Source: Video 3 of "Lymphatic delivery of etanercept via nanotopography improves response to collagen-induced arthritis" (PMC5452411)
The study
The authors induce arthritis in male Lewis rats by injecting type II collagen in adjuvant (day 0, booster day 7), give the anti-TNF drug etanercept by different routes, and measure hind limb swelling and lymphatic pumping.

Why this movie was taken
It is an example from the untreated group: a rat with induced arthritis that received no etanercept, filmed 18 days after induction. The anaesthetised, shaved rat was injected intradermally with the near-infrared dye indocyanine green at the base of the tail and on the back of the paw. The single greyscale panel shows dye fluorescence through the skin of a hind limb (785 nm excitation, 200 ms exposure); brighter means more dye signal. The vessels analysed in the study are those leading to the popliteal lymph nodes; the frames carry no anatomical labels. The printed clock runs from 0.00 to 186.30 s, about 0.57 s per distinct frame. A scale bar is drawn, but its length is not given.

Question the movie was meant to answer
Does dye-filled lymph move along the hind limb vessels, and if so how often and in which direction?

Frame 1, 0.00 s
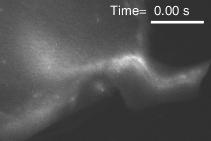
The hind limb's lymphatic drainage is on view here. Normally, blind-ended initial lymphatics take up interstitial fluid, protein and immune cells and pass them to collecting vessels. Lymphatic muscle in the walls of these collectors contracts segment by segment, and one-way valves turn each squeeze into movement toward the draining node. In normal rats, dye placed in the footpad travels to the node in the popliteal fossa (PMC8668128). Indocyanine green binds albumin in tissue fluid, so dye injected in the paw should travel with lymph, and each contraction should appear as one segment losing signal while the next gains it.

This animal is 18 days into untreated collagen-induced arthritis. In arthritic TNF-transgenic mice, TNF drives the lymphatic endothelium to make nitric oxide, which inhibits the lymphatic muscle and slows pumping and drainage (PMC4789262). So the test is whether these collectors still propel lymph, how often and in which direction.

At the start, dye already occupies the drainage route: a continuous band follows the limb, strongest around a bend that is probably the ankle, and fades into a diffuse glow nearer the body. The blurred band could reflect depth and tissue scatter, several overlapping vessels, or dye leaking into swollen skin. Filling proves that dye arrived, but a single frame cannot show whether lymph is moving now.

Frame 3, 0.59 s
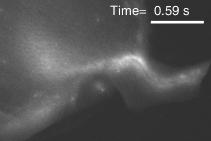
The collectors show no propulsive event over this 0.6 s: no packet of dye-laden lymph advances along the limb, and neither the bright bend nor the diffuse glow nearer the body gains or loses signal beyond the fine-grained flicker between frames.

That says little yet about pump failure. In anaesthetised mice, popliteal collectors have been recorded at anything from below one to about three contractions a minute, with the low rates in untreated arthritic animals but also in some healthy ones (PMC4789262, PMC9325893). An interval this short would therefore usually fall within one pause. Slow, steady flow could also go unseen, because a vessel evenly filled with dye looks the same whether its lymph is moving or standing still. The unchanged glow fits dye held in tissue or scattered from deeper vessels, but does not separate the two. Only a longer quiet stretch would suggest that the inflamed limb's lymphatic muscle is contracting weakly or rarely.

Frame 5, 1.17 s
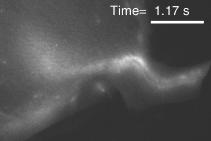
The collectors remain between propulsive events, or are moving lymph too evenly to show: by 1.17 s no packet of dye has left the paw side, and the bend and the glow nearer the body keep their brightness and position. Small differences in texture along the band are no larger than the frame-to-frame flicker, so they do not count as a contraction.

At the bend the band looks faintly split into a bright strand and a dimmer one alongside it, in both frames. This slightly favours two or more collectors running in parallel over dye leaked uniformly into the skin, although compression blurs such fine detail. If there are parallel vessels, each may have its own pacemaking lymphatic muscle, so later pulses need not be synchronous. Just over a second of quiet still fits a normal filling pause as well as inflammatory weakening of the pump.

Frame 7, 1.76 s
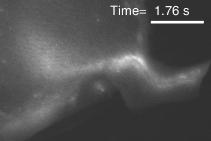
The limb's collectors still show no propulsive event: between 1.17 and 1.76 s no packet of dye-laden lymph leaves the paw side, and the signal at the bend and nearer the body stays within frame-to-frame flicker. A strong squeeze is unlikely to have slipped between frames, because in other rodent collectors a contraction and refill usually last a second or more and so would span at least two frames here. A weak one, barely narrowing the vessel, could still be hidden by scatter through the skin.

The brighter strand at the bend keeps its place beside the dimmer one, so the split is probably anatomical, such as parallel collectors or one vessel running closer to the skin, and not a passing bolus. Under two seconds of quiet still cannot separate a filling pause from an inflamed, weakened pump.

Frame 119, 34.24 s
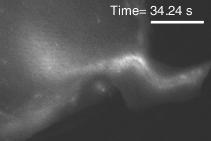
The limb's collectors rest through this whole 32 s: no segment between the paw and the body glow empties or abruptly fills, so not one contraction strong enough to shift visible dye occurs from 1.76 to 34.24 s. That is already a long pause. It fits a weak or slow pump, though rates near one or two contractions a minute would also allow it, and steady flow too even to change the vessels' load remains possible.

Beneath this quiet the dye load drifts slowly. The limb between the bend and the paw brightens by about 3%, and the glow nearer the body by about 4%, while the signal along the lower body edge falls by nearly a tenth. The gains fit a slow net arrival of dye from the paw depot that is not cleared as fast; the fall at the body edge may be another drainage territory emptying, or a small change in skin position.

The brighter strand at the bend persists, strengthening the view that it is fixed anatomy. The faint patch beside the bend, at the edge of the body, keeps its brightness and shape apart from small breathing movements, so it shows no lymph shift.

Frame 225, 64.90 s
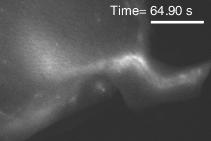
The first collector segment now gives up its lymph: between about 35.5 and 40 s the stretch just body-side of the bend loses dye, up to about 8% where it meets the bend, and does not refill by 64.90 s. The loss begins nearer the body and reaches the bend about 2 s later. The bend itself and the limb toward the paw gain nothing, while the part next to the body glow brightens slightly at about 40 s. So the lymph probably left toward the body, although the emptying spread the other way. Such a pattern is possible because a wave of muscle contraction can run against lymph flow while valves still direct the fluid; in isolated rat mesenteric collectors at equal end pressures, waves are biased to run backward (PMC12148206).

A weak contraction is the likely cause, since breathing moves the limb only briefly and the loss persists. The missing refill suggests that little lymph was arriving from behind, perhaps because the bend had not contracted to push it on. After 40 s no other segment empties.

The bright and dimmer strands at the bend stay as they were, which fits parallel collectors. The body glow continues its slow, slight rise.

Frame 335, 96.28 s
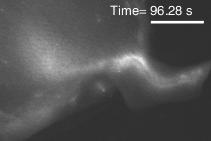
A collector segment between the paw and the bend contracts and drives its lymph bodyward: from about 69 to 72 s it loses roughly a quarter of its signal and a dark gap opens in the band. The limb from the gap to the bend brightens in step, by about 9% before the bend and less on it. The gain starts next to the gap at about 69.3 s and reaches the bend within roughly a second. Loss in one segment matched by gain in the next, toward the body, is what a lymphatic squeeze past a one-way valve should produce; breathing movement would not stay confined to these places.

The gap has regained only about half its dye by 80 s and is still slightly dim at 96 s, so refilling takes far longer than emptying. Lymph is probably arriving slowly from the paw, or the relaxing wall fills at low pressure. The limb before the bend keeps its gain and does not fall back, which argues against reflux through the valve behind it.

The bend holds the lymph it received and does not contract in turn, so this packet stops there and is not passed to the stretch nearer the body. That fits segments that fire independently, and perhaps a weakened pump, but one pulse cannot show impairment.

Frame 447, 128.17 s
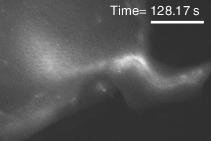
The limb's collectors return to rest: from 96 to 128 s no segment contracts, and the main change is that the paw-side segment which emptied at 70 s finishes refilling. It passes its last few percent of recovery slowly and is almost back to its earlier load by 128 s, nearly a minute after its squeeze. Refilling this slow suggests low inflow from the paw, a sluggishly relaxing wall, or both.

The lymph delivered to the bend stays there: the bend and the limb behind it keep their raised load, with no return toward the paw, as competent valves would ensure. The stretch just body-side of the bend remains under-filled and fades by another 2% near 107 s, a change small enough to be a shift in position since the lower body edge dims with it. The bend is thus holding lymph against a poorly filled segment ahead.

The small bright focus on the paw side of the bend stays in place, so it is probably a fixed feature, such as a valve sinus or a more superficial vessel segment. The haze around the band has not visibly spread, which argues against rapid ongoing leakage into the skin. Two emptyings in two minutes point to infrequent pumping, without showing why.

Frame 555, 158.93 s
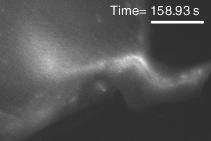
The bend now contracts, the strongest pulse so far, and sends its lymph toward the body. From about 141.5 to 145.5 s the body-side part and crest of the bend lose about a quarter of their signal, while the stretch between the bend and the body glow gains about 11% from 142 s on and keeps it. The emptying begins at the body end of the bend and spreads toward the paw in about a second, so the contraction probably ran against the lymph it moved. A sharp dark notch stays where the filled stretch meets the bend, probably marking a closed valve.

The bend then refills from behind: between 146 and 152 s the limb on its paw side dims by about 6% as the bend recovers, so lymph shifts bodyward without that limb emptying abruptly.

At about 156.5 s the paw-side segment contracts again. Its loss travels from the paw toward the bend over some 3 s, and a wave of filling runs ahead of it, reaching the limb behind the bend by 158 s and the bend itself by about 158.9 s. This is a packet crossing from segment to segment in the expected direction. Lowered pressure in the emptied bend may have eased its passage. Some 87 s separate this segment's two contractions.

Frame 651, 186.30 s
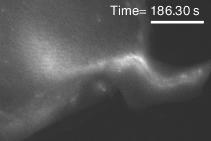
The collectors finish the paw-side contraction under way at 159 s and then refill. The contracting segment reaches its lowest load near 161 s, about a sixth below its resting level, and is nearly full again by 168 s. The same segment needed almost a minute after its first squeeze, so either this contraction expelled less or inflow is now faster.

The bend, still short of dye from its own contraction, takes up the delivered lymph: it rises from 159 s to about 170 s and then levels off a few percent below its load before contracting. The stretch between the bend and the body glow keeps everything it gained and does not dim as the bend refills. So the bend was resupplied from the paw side and not by backflow, which suggests that the valve between them holds.

No segment contracts from about 162 to 186.30 s. In this limb a contraction shows as a fast emptying followed by a much slower refill, and the dye stays in the segment ahead between pulses. That explains how the route can look filled while lymph still moves in rare steps toward the body.

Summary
Lymph collectors pump when muscle in their walls squeezes one segment at a time and valves block backflow. Indocyanine green, bound to protein in the lymph, shows how full each segment is. In this untreated arthritic limb the route from paw through the probable ankle bend toward the body is filled from the start, and lymph moves along it in a few separate steps. After 35 quiet seconds the stretch just body-side of the bend loses a little dye (35.5-40 s). A segment between paw and bend then empties by a quarter and fills the limb up to the bend (69-72 s). The bend empties by a quarter and fills the stretch nearer the body (141.5-145.5 s), and refills from the paw side. The paw-side segment contracts a second time (156.5-161 s), and its packet can be followed to the bend. Emptying takes 2-5 s; refilling takes from about 10 s to nearly a minute. Contraction is inferred from emptying matched by filling next door; the limb shows only small breathing movements.

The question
Yes, dye-filled lymph moves, and the three clear transfers all run from the paw toward the body; the first, weak one probably does too. Four emptyings occur in 186 s, about 1.3 a minute over the whole visible limb, but each segment contracts only once or twice, at most about 0.65 a minute. The paw-side segment's two contractions are 87 s apart. No backflow of dye is seen, although two emptyings spread from the body side toward the paw. That lies near the low rates of untreated arthritic TNF-transgenic mice, 0.4-0.8 a minute (PMC4789262, PMC9325893), but healthy mice in one of these studies averaged only about 1. The study's companion example of a treated limb shows more frequent packets crossing the limb toward the body, and its other untreated example shows movement both ways. One animal each, with no healthy limb, cannot show that arthritis slowed this pump.

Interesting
1. Neighbouring segments contract separately, and perhaps each influences the next. The bend received lymph at 70 s but contracted only 72 s later; once it had emptied, the paw-side segment fired within 15 s. Lower pressure ahead might ease ejection, or this may be coincidence. Confidence is high for separate contractions, low for coupling. Longer recordings, with lags between segments compared against chance, would test it.

2. Emptying can spread against the lymph it moves. The bend empties from its body end pawward in about a second, yet the lymph goes bodyward, whereas the second paw-side contraction spreads bodyward. Isolated rat mesenteric collectors show both directions, depending on the pressure at each end (PMC12148206). Confidence is moderate, since only a few frames resolve each wave. Faster imaging, and raising pressure at either end, would test whether pressure sets the direction here.

3. The glow nearer the body, probably over the popliteal region, rises steadily by about 14%, while the lower body edge loses about a fifth of its signal. Dye may be accumulating in one drainage territory and clearing from another, possibly the tail-base route. Confidence is high for the brightness trends and low for the cause, as slow skin drift could contribute. Injecting each site separately and imaging the excised nodes would test this.

